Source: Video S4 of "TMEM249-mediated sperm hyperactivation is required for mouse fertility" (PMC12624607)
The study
The authors delete the Tmem249 gene in mice with CRISPR/Cas9 and compare sperm from knockout and wild-type males. Earlier work suggested that TMEM249 may be part of CatSper, the calcium channel of the sperm tail.

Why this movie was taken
It belongs to a set (Videos S3–6) made to compare the tail beat of wild-type and knockout sperm. Sperm are kept in capacitating conditions and filmed at 10 min or 90 min, with heads tethered to the glass or dish bottom so that the tail movement can be followed. The caption is only "VideoS4" and no label is visible in the frames supplied, so it is unsure which genotype and which time point this is. It is a single greyscale field with several sperm, bright on grey, with no fluorescent marker mentioned. Recording was at 200 frames per second; playback speed and scale are not given.

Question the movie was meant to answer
How does the tail of each sperm move, which parts of it bend and by how much, and do sperm in the field differ?

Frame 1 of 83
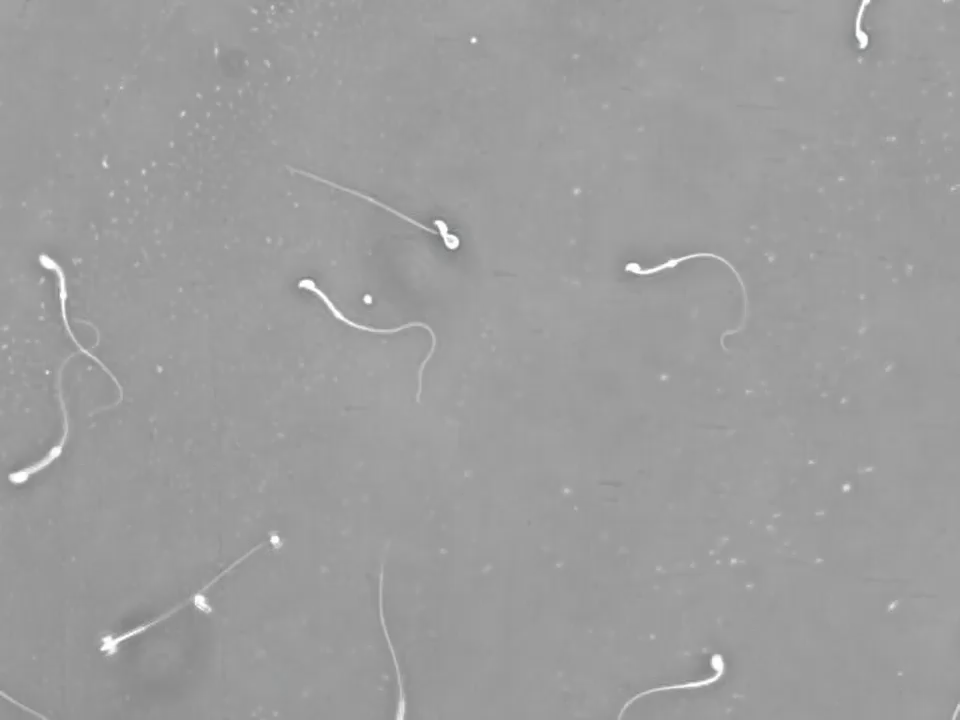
These are mouse sperm, cells built around one flagellum. Behind the hooked head lies the midpiece, where mitochondria wrap the axoneme and make the tail thick and bright; beyond it the thinner principal piece, stiffened by a fibrous sheath, tapers to the end piece. Dynein motors slide the axonemal microtubules, and switching activity between opposite sides turns sliding into bends that normally travel toward the tip. In wild-type sperm, capacitation promotes calcium entry through CatSper in the principal piece, and the beat becomes deep and asymmetric (hyperactivation). The experiment asks whether losing TMEM249 alters that response; this field's genotype and time point are unknown.

Several sperm hold bends consistent with an active beat, although one frame cannot show movement. The central cell's tail curves first one way and then the other, whereas the cell to its right has a broad principal-piece arc and a small reverse hook at the tip. The two crossing sperm on the left bend mostly beyond the midpiece. Their bead at the midpiece's end is probably a retained cytoplasmic droplet. Two other tails are almost straight, one behind a doubled-back head region and one carrying attached material, so these cells may be immotile or damaged.

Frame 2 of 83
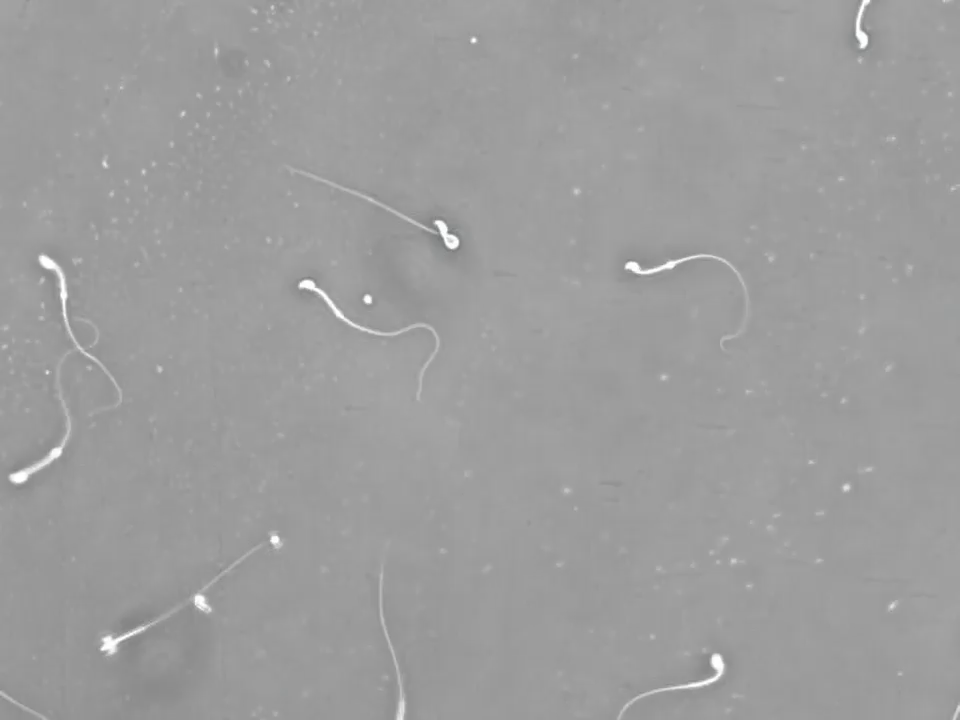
The bent sperm are actively beating: dynein-driven sliding is shifting their bends, while over so small a step their heads hardly move. In the central cell, the first principal-piece bend deepens and moves slightly away from the head, and the next, opposite bend also advances outward while the tip lags. This small step fits a wave travelling toward the tip. The cell to its right largely keeps its broad arc, but its reverse hook tightens and shifts a little distally.

In the crossing pair, the lower cell deepens the bend just beyond its midpiece, and the upper cell's sharp distal bend moves slightly tipward. These changes are only a small part of a stroke, probably because the interval is a few milliseconds, so beat amplitude and asymmetry cannot yet be judged, nor can it be told which heads are attached.

The doubled-back sperm and the one carrying attached material do not move, which supports immotility but needs a longer interval to confirm.

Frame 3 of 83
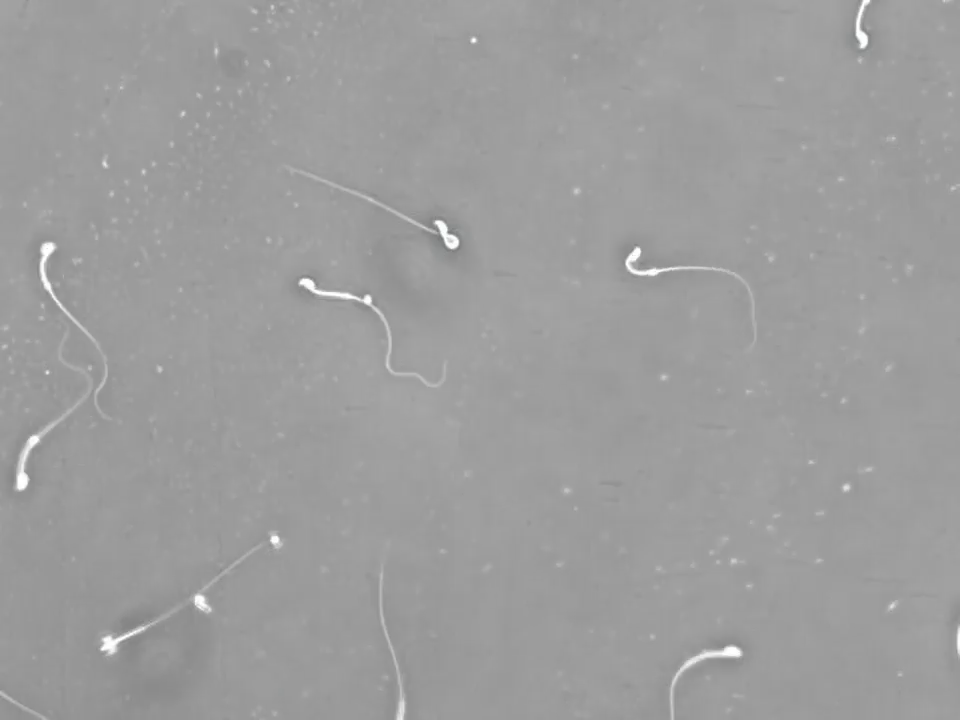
The beating sperm reverse bends near the head, so dynein activity has probably switched to the opposite side of the axoneme there. In the cell right of centre, the head swings as the front of the tail folds into a tight bend, while the principal piece straightens behind a smaller arc and the tip hook disappears. The central cell's distal tail is redrawn into several short bends, and its tail now touches a small particle beside it. Both left-hand sperm reverse the curve around the midpiece and uncross, and the lower right sperm also flips its proximal bend.

The midpiece therefore takes part in the beat, contrary to the first impression from the left-hand pair. Sperm lacking the CatSper subunit CATSPERζ have a rigid midpiece and front principal piece (PMC5362262), but one reversal cannot identify the genotype or establish hyperactivation.

This step is several times larger than the last and a large part of a beat, so the direction of wave travel cannot be read from it. The doubled-back sperm and the one carrying material remain still.

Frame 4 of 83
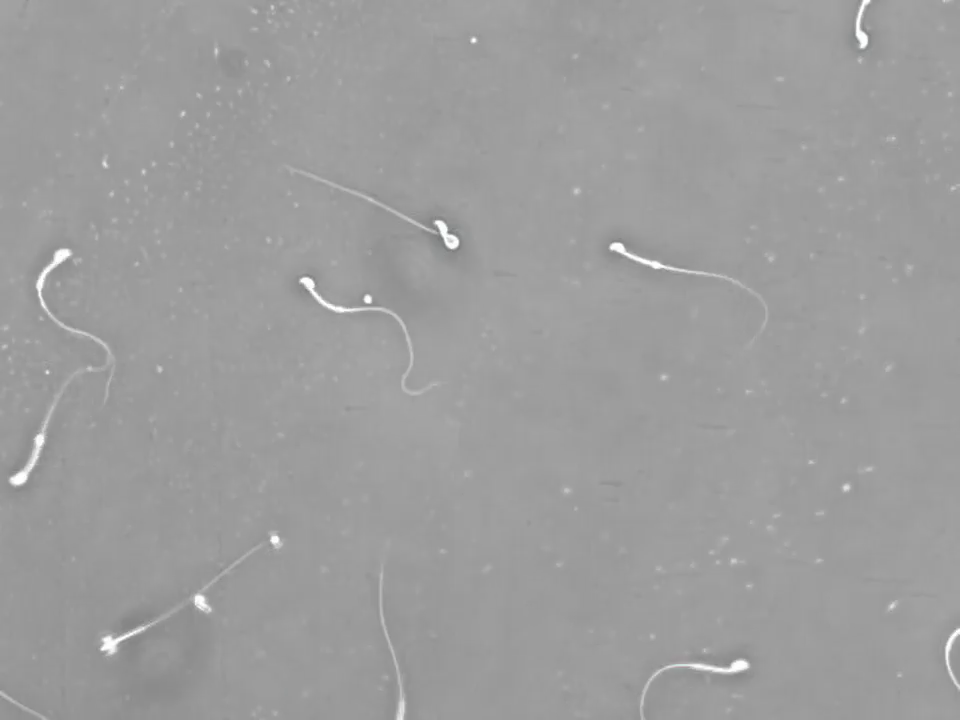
The beating sperm form new bends near the head and carry others farther along the tail, so dynein switching continues along a working axoneme. In the central cell, the midpiece forms a fresh curve, the two opposite bends beyond it lie farther out, and the terminal hook is lost. The lower right sperm likewise has its large bend farther from the head, with a reverse curve behind it. Both fit a tipward wave, although steps this large leave aliasing possible.

The cell right of centre straightens its tightly folded midpiece, which shows that this region is not locked stiff here. Its head swings widely while the end of its midpiece barely moves, so most of the bending in this step is within the midpiece; a fixed attachment there is not shown, because that point had shifted clearly in the step before. The upper left cell deepens its proximal bend, and its neighbour reverses midpiece curvature; their distal tails overlap again.

The two still cells remain unmoved.

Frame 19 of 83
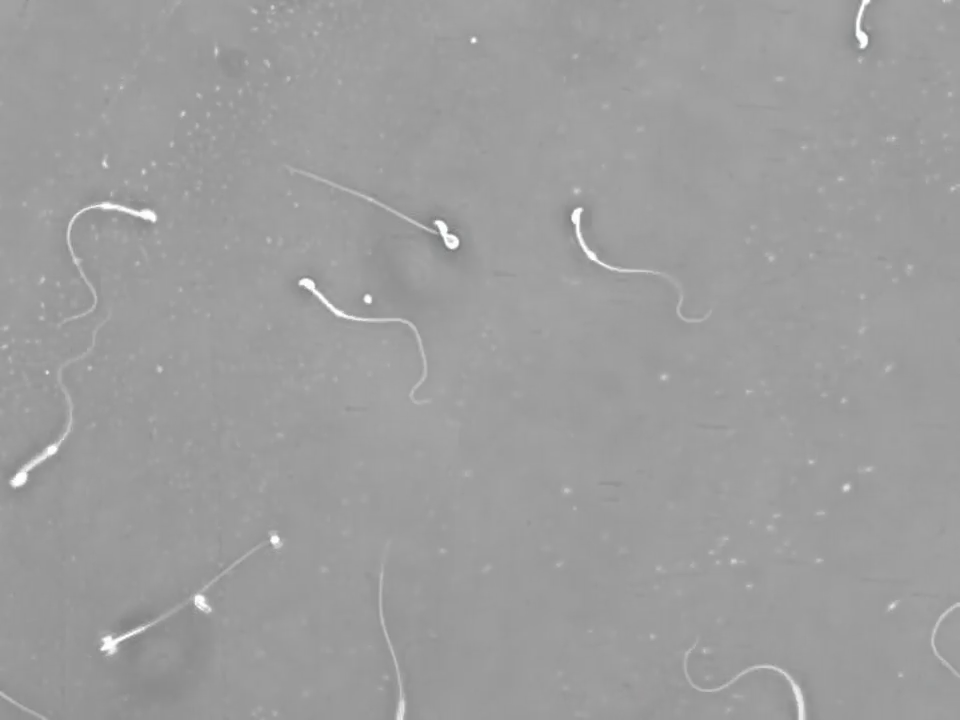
The beating sperm keep their axonemes working, and three turn that beat into movement: the upper left, right-of-centre and lower right cells each advance head-first while the still sperm stay put, so their own tails propel them. The right-of-centre cell also appears to roll about its long axis near frame 11. Its path first veers counterclockwise; then its head flares on a straight tail, its hooked profile is briefly lost, its principal-piece arc switches sides and it turns clockwise. In mouse sperm, a bright head on a straight tail marks such a roll, and the cheek facing the glass sets the turning sense in cells that do not roll (PMC4354980). The other two movers curve clockwise as well.

The central and lower left cells remain anchored by their heads. Their midpieces reverse and deep alternating bends occupy the principal piece, so neither has a stiff proximal tail. A tail beating in from the right edge is another active cell.

No lasting hyperactivated-type beat is evident. The two still cells are now more convincingly immotile.

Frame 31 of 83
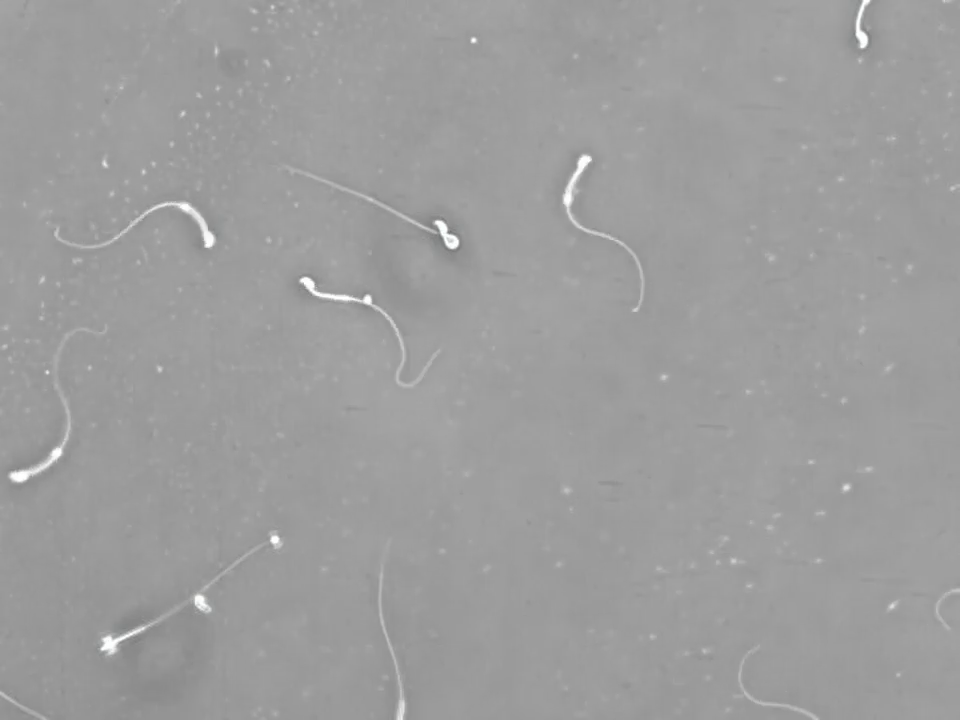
The motile sperm keep beating, and three are carried head-first by it. The upper left cell advances nearly two midpiece lengths and the right-of-centre cell more than one, both still curving clockwise; the lower right cell has left all but its distal tail outside the field.

In the upper left cell the midpiece hooks one way, straightens and curves the other way while the principal-piece arc runs out to the tip (frames 27 to 30), strong support for tipward waves driven by alternating dynein activity. The right-of-centre cell repeatedly folds its midpiece into a tight hook against the turn (frames 22 and 25) but bends it only modestly the other way, so its proximal beat looks one-sided. The anchored lower left midpiece reverses too. All four sperm with visible midpieces still bend there in both directions, which argues against the proximal rigidity reported in CatSperz-null sperm (PMC5362262) but does not settle genotype or time point.

The tail at the bottom centre and the cell at the upper right edge are also unmoved, so activity differs sharply between sperm.

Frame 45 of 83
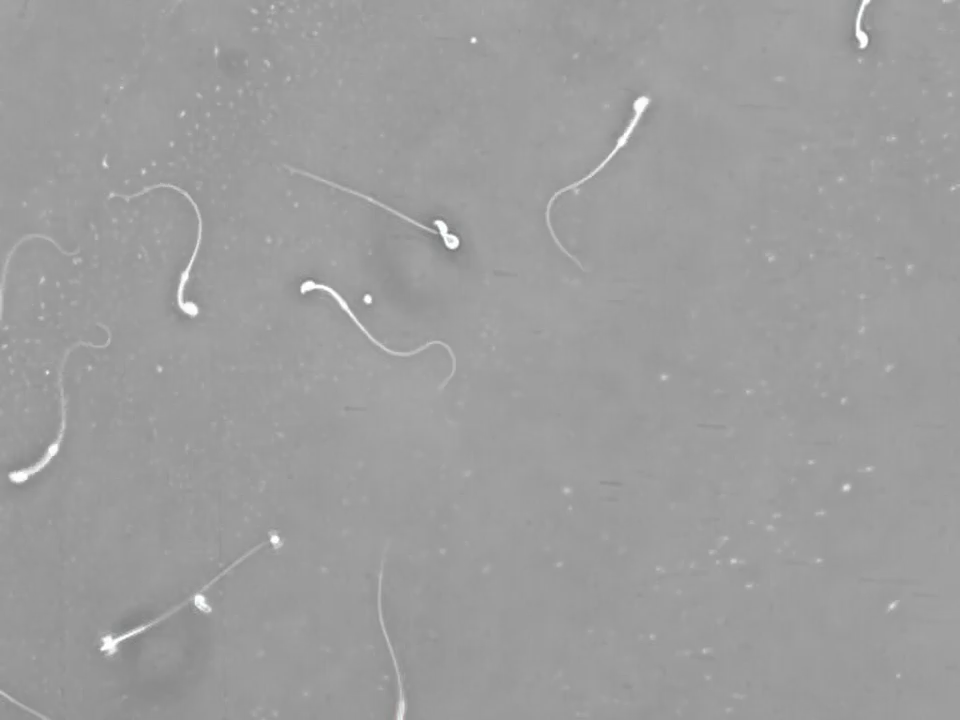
The motile sperm keep swimming or beating in place, so dynein switching is sustained. The upper left and right-of-centre cells each gain well over another midpiece length and keep turning clockwise as viewed; the lower right cell has left the field. The shared turn could reflect a net asymmetry in the beat or contact with the glass. The right-of-centre cell again folds its midpiece into deep hooks on one side only, against its turn (frames 36 and 44), and straightens between them; the upper left cell bends its midpiece about equally both ways. Deep one-sided bending is a feature of hyperactivation, but here it is intermittent and in one cell.

The anchored central cell returns to nearly the same tail shape about every three frames and the upper left midpiece about every four, so their rhythms differ, though sparse sampling could distort both. No proximal stiffening has developed. In the left-hand cells the bead travels with the midpiece, supporting a retained droplet.

A tail beating in from the left edge adds another active cell. The immotile sperm remain still.

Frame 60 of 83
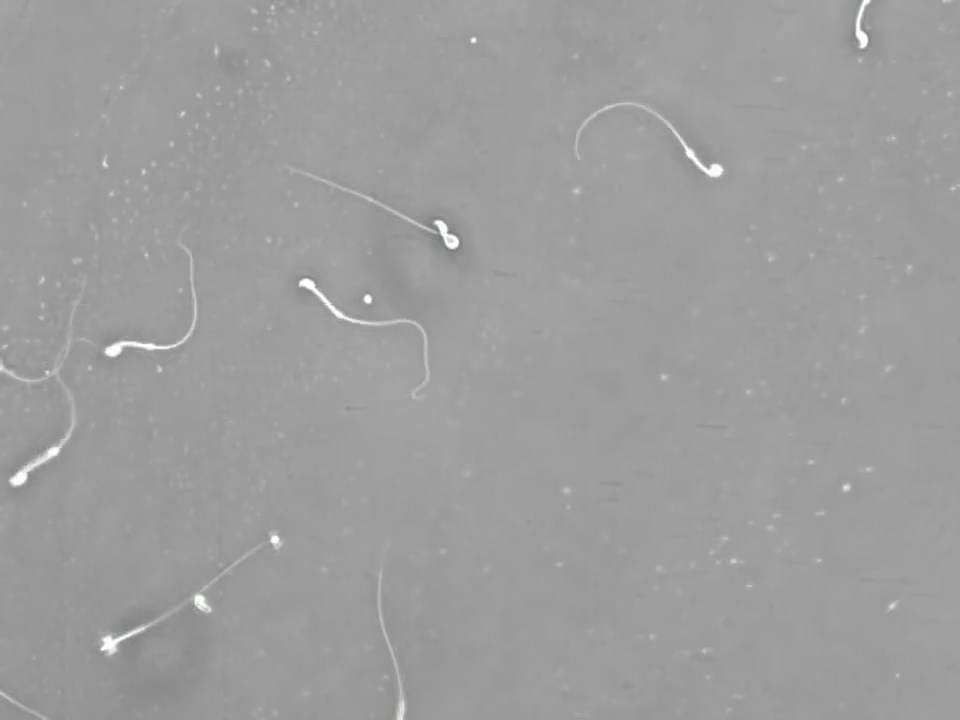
The two free swimmers keep a progressive beat on clockwise arcs as viewed. Each head advances about two more midpiece lengths, and the right-of-centre cell turns through roughly a right angle. In both cells the deepest principal-piece bend curves toward the inside of the turn, whereas the opposite bend is shallower. In mouse sperm that do not roll, such waveform asymmetry sets a circular path (PMC4354980), so a bias in dynein-driven bending probably does much of the turning, although surface contact may contribute. The bias is not slight, because the arcs have a radius of less than half a sperm length. The right-of-centre midpiece meanwhile bends only shallowly, without its tight hooks, so this turn does not depend on them. Clear hyperactivation is still not shown, and genotype and time point remain open.

The anchored central cell still cycles through nearly the same shapes, and the lower left midpiece keeps flexing as its head pivots, so no proximal stiffness has appeared. The left-edge tail now beats across the lower left cell's tail without stopping either.

The immotile cells stay unmoved, including a tail at the lower left corner.

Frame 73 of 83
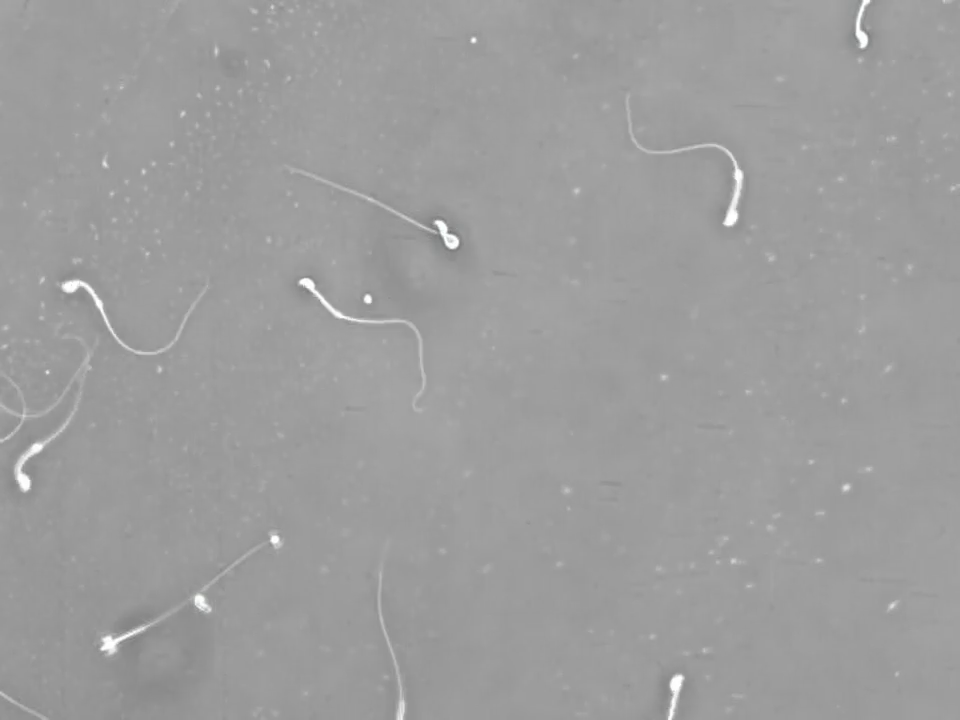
The motile sperm keep beating, so dynein switching has not faded. The upper left swimmer runs head-first through the crossed tails of the lower left and left-edge cells (frames 62 to 69) and comes out beating, having advanced about two midpiece lengths; the right-hand one advances about one. Both still turn clockwise as viewed, so meeting other tails neither stops nor reverses the swimmer.

The right swimmer's midpiece again folds into a tight hook against the turn, which deepens over frames 69 to 71 and then straightens, while a deep principal-piece arc still curves with the turn. Its bend bias therefore has opposite sides in midpiece and principal piece. Such strong, one-sided proximal bending resembles hyperactivated sperm (PMC4354980), but the cell keeps progressing, so the beat mode is unsettled. It again argues against proximal stiffness.

The central cell returns to almost its earlier shape, and the lower left midpiece flexes both ways about its anchored head. A second beating tail crosses the first at the left edge. A sperm enters at the bottom; it may be the lower right cell coming back round a circle, since it too shows no midpiece bead. The immotile cells stay unmoved.

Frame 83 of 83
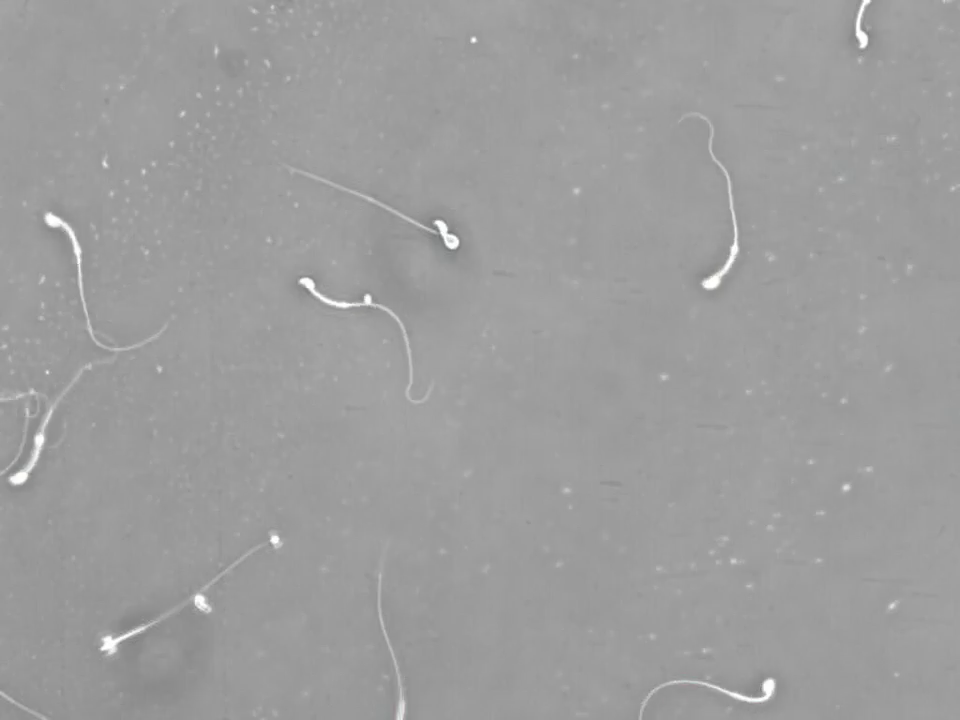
The beat still drives steady progressive motility. The upper left and right-hand sperm each advance about one and a third midpiece lengths, still clockwise, and the upper left cell has now come full circle. The sperm that entered at the bottom swims nearly two, also turning clockwise. It nearly retraces the lower right cell's first path, about 75 frames later, close to the time the upper left cell took for its circle. It is therefore probably that cell returning, not a new swimmer. Three cells sharing one turning sense suggests a common beat bias or surface effect, perhaps both.

The central midpiece reverses and nearly recovers its shape within two new images, frame 81 being a repeat of 80. The upper left cell covers about a quarter of its length in these ten frames. At 200 per second that would be roughly 600 µm/s for a cell about 120 µm long, against published path speeds of about 135 to 240 µm/s (PMC4354980), so recorded frames were dropped.

Every clearly visible motile midpiece has bent both ways, while the immotile cells never moved. Hyperactivation is not established, although the right-hand cell's deep midpiece hooks leave it open; genotype and time point cannot be identified.

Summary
Each motile sperm runs its axoneme as a self-sustained oscillator: dynein activity probably alternates between sides, bending the midpiece both ways and sending waves through the thinner principal piece toward the tip. The frames carry no clock. Most recorded frames were dropped, since at 200 per second the swimmers would move several times faster than mouse sperm do, so I time events by frame number.

The beat was established from frames 1 to 4 and persisted to frame 83. The anchored lower left midpiece swings over a similar range almost throughout. It and the central cell return about every three frames, the upper left cell about every four, although sparse sampling could alias these rhythms.

The upper left, right-of-centre and lower right cells swam head-first by frame 19. The right-of-centre cell apparently rolled near frame 11 and changed from a counterclockwise to a clockwise path. The upper left cell completed a clockwise circle by about frame 77 and the right-of-centre cell about three-quarters of one, each roughly three-quarters of a sperm length across. The lower right cell left the field and probably came back round its own circle from frame 66. Their beat is therefore clearly asymmetric, unless the glass does much of the turning. Several other sperm never moved.

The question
The movie answers this partly. Motile tails bend along their whole length. The midpiece flexes both ways, about equally in the upper left cell. In the right-of-centre cell the deepest bends are tight hooks on one side (about 60 to 80 degrees in frames 22, 25, 36, 44 and 69 to 71). The principal piece carries large arcs, up to about a half circle (same cell, frame 60), and opposing bends share the tail in the upper left cell at frame 31. No proximal stiffness develops, whereas in companion Video S6, also unlabelled, several tails hold the front part nearly straight or fixed and bend mainly beyond it.

Sperm differ sharply: some circle, some beat while anchored, and others are immotile (compare frames 1, 31, 60 and 83). Clear hyperactivation is not established, though the tight circling and one-sided hooks leave it open. Sperm lacking TMEM249 lose CatSper from the tail and fail to hyperactivate (PMC10055175), but true frequency, genotype and time point cannot be determined without calibrated timing and labels.

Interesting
1. Three swimmers turn clockwise, and one does so only after an apparent roll. In mouse sperm that do not roll, the left cheek facing the glass goes with clockwise circles and the right cheek with counterclockwise ones (PMC4354980). The shared turn therefore probably reflects an asymmetric beat with the same cheek down, though surface drag may add to it. Sparse sampling limits confidence in the roll. Scoring head orientation at full frame rate, with and without CatSper inhibition, would test this.

2. The central cell's tail repeatedly meets a particle that stays in place (frames 3, 31 and 83) and lies clear of it in frames 1 and 60. The edge of the tail's sweep falls at the particle throughout. The particle may limit the stroke on one side and help trigger reversal, or the contact may be incidental. I have low confidence in an effect. Placing a micropost beside tethered sperm and comparing bend angle and reversal timing would test it.

3. Several motile sperm carry a probable droplet at the midpiece's end, and one immotile sperm is doubled back near its head. Incomplete maturation, poor volume control or handling damage could explain these. The bead moving with the midpiece makes a droplet likely, but a link to the fold is a guess. Droplet staining, viability dye and osmotic tests across genotypes would help.

